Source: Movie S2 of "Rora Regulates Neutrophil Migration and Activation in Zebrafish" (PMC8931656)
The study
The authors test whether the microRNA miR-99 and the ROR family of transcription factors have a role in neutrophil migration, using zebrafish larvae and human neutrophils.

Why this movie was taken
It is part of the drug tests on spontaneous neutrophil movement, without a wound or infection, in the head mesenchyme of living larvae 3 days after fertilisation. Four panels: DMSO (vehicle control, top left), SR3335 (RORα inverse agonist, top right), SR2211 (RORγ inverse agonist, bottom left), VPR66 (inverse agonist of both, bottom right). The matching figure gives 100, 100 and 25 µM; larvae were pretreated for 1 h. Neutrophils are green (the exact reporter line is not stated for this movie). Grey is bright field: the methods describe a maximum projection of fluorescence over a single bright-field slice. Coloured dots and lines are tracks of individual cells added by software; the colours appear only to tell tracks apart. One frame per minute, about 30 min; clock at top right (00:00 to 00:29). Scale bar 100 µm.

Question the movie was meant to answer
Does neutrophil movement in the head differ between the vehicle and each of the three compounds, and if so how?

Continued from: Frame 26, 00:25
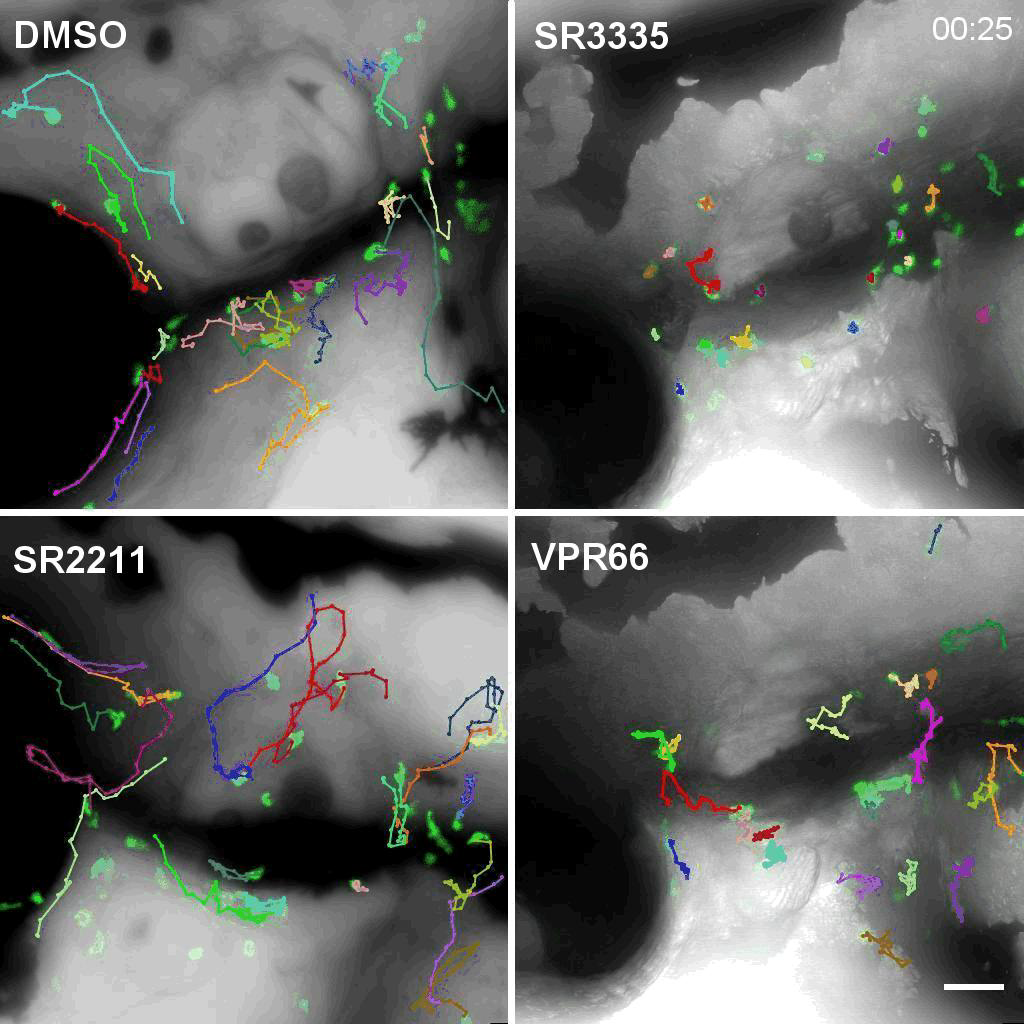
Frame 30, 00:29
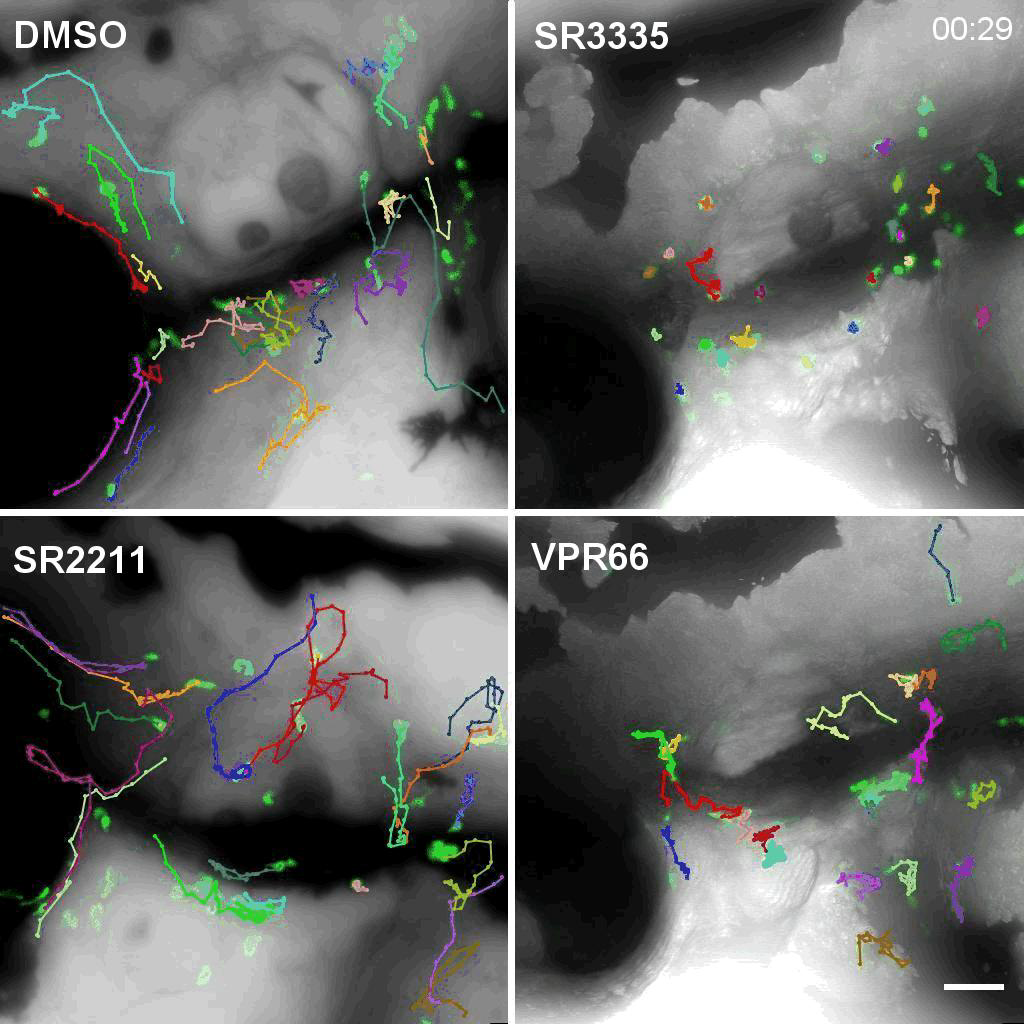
Neutrophils keep the same treatment contrast to the end. The long-distance DMSO crawler reverses again, now dorsally along the ear margin, and another cell climbs farther up the eye margin, so polarity is still being renewed. Under SR2211, a cell in front of the ear runs ventrally down an earlier cell's route, supporting biased but not fixed paths, while an elongated one behind the ear pushes dorsally. Nearby, several signals come together, by contact or depth overlap.

SR3335 neutrophils stay almost fixed. Under VPR66, one over the ear advances posteriorly and the small dorsal signal keeps moving ventrally, making a motile cell more likely.

Crawling is therefore nearly arrested by SR3335, partly suppressed by VPR66, and not visibly reduced by SR2211. This fits a need for RORα activity more than RORγ, perhaps for protrusion or traction. One larva each, unequal doses, possible toxicity and unproven SR2211 target engagement leave that provisional.

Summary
Neutrophils patrolled the unwounded head in the DMSO larva by repeatedly choosing, keeping and replacing a leading side. From other work, actin-driven protrusion under PI3K and Rac, followed by myosin II contraction at the rear, powers such crawling. By 00:05, many DMSO and SR2211 cells had already moved several body lengths in varied directions, even after allowing for a dorsal slide of the DMSO larva. By 00:13, DMSO cells that had jittered were travelling and others had doubled back, so pausing and polarity were reversible. SR2211 cells turned, looped and reused stretches of each other's paths (00:13–00:29).

SR3335 neutrophils stayed small and mostly rounded, and most were nearly fixed throughout. A few did crawl: one above the eye left the view by about 00:05, one behind the ear moved about 40 µm between 00:05 and 00:09, and one ahead of the ear stretched, bent ventrally and stopped (00:09–00:21). Some motility machinery therefore survived. VPR66 cells occupied the middle: most reshaped and shuttled locally, while a few travelled, including one that covered about 120 µm below the ear by 00:21. RORα and RORγ act through transcription; their link to protrusion or traction here is inferred, not shown.

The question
Yes, movement differs between these larvae: SR3335 almost abolishes neutrophil crawling, VPR66 reduces it unevenly, and SR2211 does not visibly reduce it compared with DMSO. Over the first 14 minutes the median step was roughly 9 µm per minute in DMSO (corrected for the slide), 12 in SR2211, 4 in VPR66 and 2 in SR3335, the last close to outline jitter. The contrast is clear at 00:05 and persists to 00:29. Turning and reversal also continue under SR2211.

The movie answers the question only partly. It shows the contrast but not its cause. The pattern fits a greater need for RORα than RORγ, yet each condition is one larva, VPR66 was given at a lower dose, SR2211 engagement is unproven, and SR3335 and VPR66 heads have ragged surfaces that suggest toxicity. The study's Movie S4 helps: neutrophils in a larva of the dominant-negative Rorα line step about 3–4 µm per minute against 7–8 in its control, with no drug and no ragged surface. That supports a RORα role but is milder than the SR3335 arrest.

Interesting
1. The SR3335 larva sheds a piece of its surface: a rounded lobe about 50 µm across, attached at the dorsal edge at 00:00, is free by 00:04. In addition, ventral tissue flickers strongly from frame to frame under VPR66, probably from heartbeat or blood flow, but not at the matching place under SR3335. Arrest could therefore be secondary to a failing larva (moderately sure of the shedding's meaning, unsure about circulation). Film the heart at high speed, use cell-death dyes, test washout and lower doses, and inhibit RORα only in neutrophils.

2. SR3335 and VPR66 neutrophils do not gather at these ragged edges, although wounds usually attract them. Either they cannot respond, or the edges release no effective signal (fairly sure of the absence, unsure of the cause). Make a laser wound after treatment and image hydrogen peroxide or calcium alongside the cells.

3. Neutrophils beneath the ear in DMSO and in the ventral SR2211 group tend to linger, and an arriving cell in each stays there, although at least one DMSO cell leaves its group anteriorly (00:21–00:25). Weak local retention by matrix, vessels or chemokine is possible (low confidence; depth overlap could contribute). Image in three dimensions with vessels labelled, and block Cxcr4.

